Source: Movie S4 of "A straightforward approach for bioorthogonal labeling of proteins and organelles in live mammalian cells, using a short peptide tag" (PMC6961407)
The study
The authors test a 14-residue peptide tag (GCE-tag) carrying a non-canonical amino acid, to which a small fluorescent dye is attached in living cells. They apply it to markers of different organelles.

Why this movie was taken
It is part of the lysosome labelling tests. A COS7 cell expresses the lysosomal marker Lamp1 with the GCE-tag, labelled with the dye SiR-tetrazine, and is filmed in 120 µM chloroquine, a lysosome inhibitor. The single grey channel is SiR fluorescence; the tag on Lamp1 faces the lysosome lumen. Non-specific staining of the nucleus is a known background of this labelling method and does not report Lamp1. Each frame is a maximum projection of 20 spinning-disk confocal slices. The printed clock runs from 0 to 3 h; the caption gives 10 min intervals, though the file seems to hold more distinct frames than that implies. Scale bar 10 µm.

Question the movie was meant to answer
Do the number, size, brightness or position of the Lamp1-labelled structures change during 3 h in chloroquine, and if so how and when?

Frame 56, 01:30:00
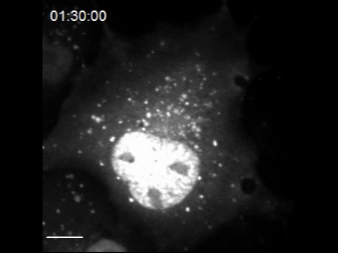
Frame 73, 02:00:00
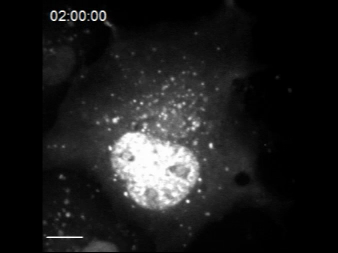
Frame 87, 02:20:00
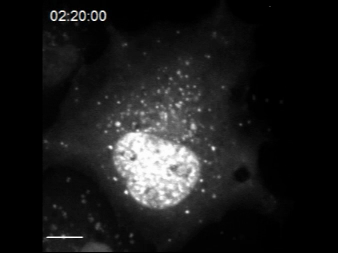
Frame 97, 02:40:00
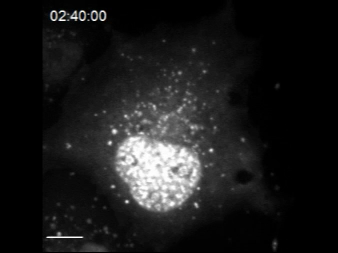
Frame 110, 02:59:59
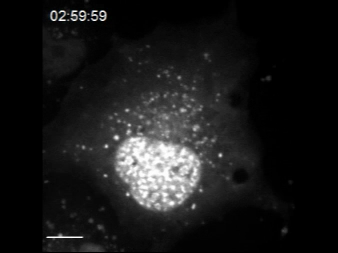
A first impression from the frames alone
Nucleolar dye signal seems to fall and then return inside the nucleoli, a reversal that simple bleaching would not give. Seen: nucleoli are pale grey against a saturated nucleoplasm at the start. They look progressively darker to about 90 min (frames 56-57). From about 110 min (frames 69-75) brighter cores appear inside them, and at 180 min they are barely distinct. Known: this dye stain does not report Lamp1, and bleaching or washout alone should not raise a local signal. Inference: a dye-bearing pool, such as free dye, dye-linked non-canonical amino acid or its charged tRNA/synthetase, may enter the nucleoli late, or nucleolar density may change. The summary noted the filling but not the apparent reversal. A change in display scaling, focus or nuclear height could mimic it, because bright nucleoplasm above or below a flattened nucleolus would fill it in a maximum projection.

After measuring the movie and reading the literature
Dark nucleoli fill with dye from the centre
In one brightly dye-labelled cell filmed in chloroquine, three of three dark nucleoli dimmed for about 80-100 minutes and then looked brighter again at their centres while the surrounding nucleus kept fading, but the one measurable neighbouring nucleus did not do this.

Single z-slices, a nucleolar marker and a drug-free film would decide what this is; none is available. What can be shown is a change in 3 of 3 nucleoli of one cell.

Nucleoli often appear as dark holes when a dye fills the rest of the nucleus, and these begin that way. The file has 19 real time points, ten minutes apart; the rest are repeats. After aligning the nucleus, all three nucleoli dim until about 80-100 min, then brighten: means go from 165, 157 and 151 at 90 min to 192, 169 and 161 at 180 min, while nucleoplasm, perinuclear cytoplasm and a neighbouring nucleus fade. One thin cytoplasm patch stays level. A display change cannot produce opposite trends, and bleaching cannot raise a signal.

The rise is in the middle. The deepest pixels climb from 152, 144 and 130 at 80 min to 220, 202 and 192 at 180 min; the rim falls in two nucleoli and rises slightly in the left one, and dark pockets remain beside the cores. Centre-minus-rim contrast changes sign at 120-140 min. Nucleoplasm granules in chance positions match each core 3-6% of the time, and all three together about 0.1%.

Projection remains the main rival, at about 35%. The nucleus changes outline and may be rounding up, putting bright nucleoplasm over the nucleoli. Simple overlap should fill edges first, which is not what is seen, but granules over a flattened nucleolus are not excluded.

If the change is inside the nucleoli, dye-tagged suppressor tRNA is a candidate: the authors blame charged tRNA for nucleolar background, and their earlier paper attributes nuclear SiR signal to labelled tRNA. That identity is untested. Fresh dye is unlikely, since it was washed out before imaging.

The cause is also untested. The one measurable neighbour, under the same drug and light, keeps its dark nucleolus (ratio 0.77 at 90 min, 0.69 at 180 min), which counts against chloroquine as a sufficient cause. Dye load, light damage (known for a SiR probe under strong light) or poor cell health would fit. A chloroquine relative disrupts nucleoli, though chloroquine did not degrade the polymerase subunit there. Nucleolar segregation over hours is known with actinomycin D.

The paper's Fig. 5a shows the first and last states without comment, and the other movies are too short. The dip and return are real in the projected image of one cell; late entry of a dye pool is one open explanation.

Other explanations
1. Projection overlap (about 35%). For: the nucleus loses its notch and its outline falls from about 5,400 to about 4,600 px (threshold-dependent), so it may be rounding up; granules matching each core alone are not rare (3-6%). Against: simple overlap should fill thin edges first and leave the centre darkest; here the centre rises most in 3 of 3, and the three together are rare by chance. Decisive test, single slices, not available.

2. Display rescaling (<3%). A monotonic global rescale cannot raise nucleoli while nucleoplasm and neighbour fall. Saturation does hide the true nucleoplasm level early on.

3. Focus drift (<5%). By eye, puncta remain sharp and the neighbour nucleolus becomes clearer; not measured separately.

4. Sharpening filter as sole cause (<2%). Methods allow unsharp mask/Gaussian filtering, which could exaggerate cores and granules; a fixed filter should not act only after 100 min.

5. Bleaching or washout alone: rejected, it cannot raise a local signal.

6. Fresh free dye entering late: disfavoured; dye was washed out before imaging and the neighbour does not fill.

7. Nucleolar segregation as after Pol I inhibition: a sub-case of the best explanation; persisting dark pockets beside cores would fit, but there is no marker.

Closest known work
PMC6162220 (opened), nearest: same technique, COS7 and SiR-Tet; nuclear background depends on the amino acid and is attributed to labelled tRNA-Pyl, exchanging with cytosol, part of it immobile and unidentified. Left as new: a time course over hours with nucleolar dimming then centre-out return, in one cell; passages read, not every line.
PMC7205879 (opened): amodiaquine inhibits Pol I and gives nucleolar caps by 6 h in U2OS; chloroquine shares expression changes but did not degrade RPA194 there. Mostly against a strong chloroquine effect.
PMC5708645 (opened): live nucleolar segregation after actinomycin D, complete in about 2-3 h. Similar timescale; different drug and protein markers.
PMC11503488 (opened): a SiR probe was phototoxic under strong 640 nm light. Different probe and dose.
PMC5133708 and PMC6497782 (openings only): nucleolar oxidation as a general stress response; nucleolus detaining outside proteins under stress.

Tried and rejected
Neighbour nuclei: the left one keeps a dark nucleolus; the lower one is too cut off to measure. The left nucleolus was located automatically; before about 150 min the minimum lies at the search edge, so early ratios are approximate. The fixed box on that neighbour (30 to 18) is not used, because the moving nucleolus enters it late. Ratios to nucleoplasm were rejected for the main claim: 62% or more of its pixels are saturated through 90 min. Mask tails at the nuclear edge were trimmed for left and bottom in the depth analysis; the unsaturated-pixel comparison did not cover the bottom nucleolus. Other movies as controls: too short. Searches on chloroquine and nucleoli, this labelling background, SiR phototoxicity and nucleolar accessibility gave no direct match.

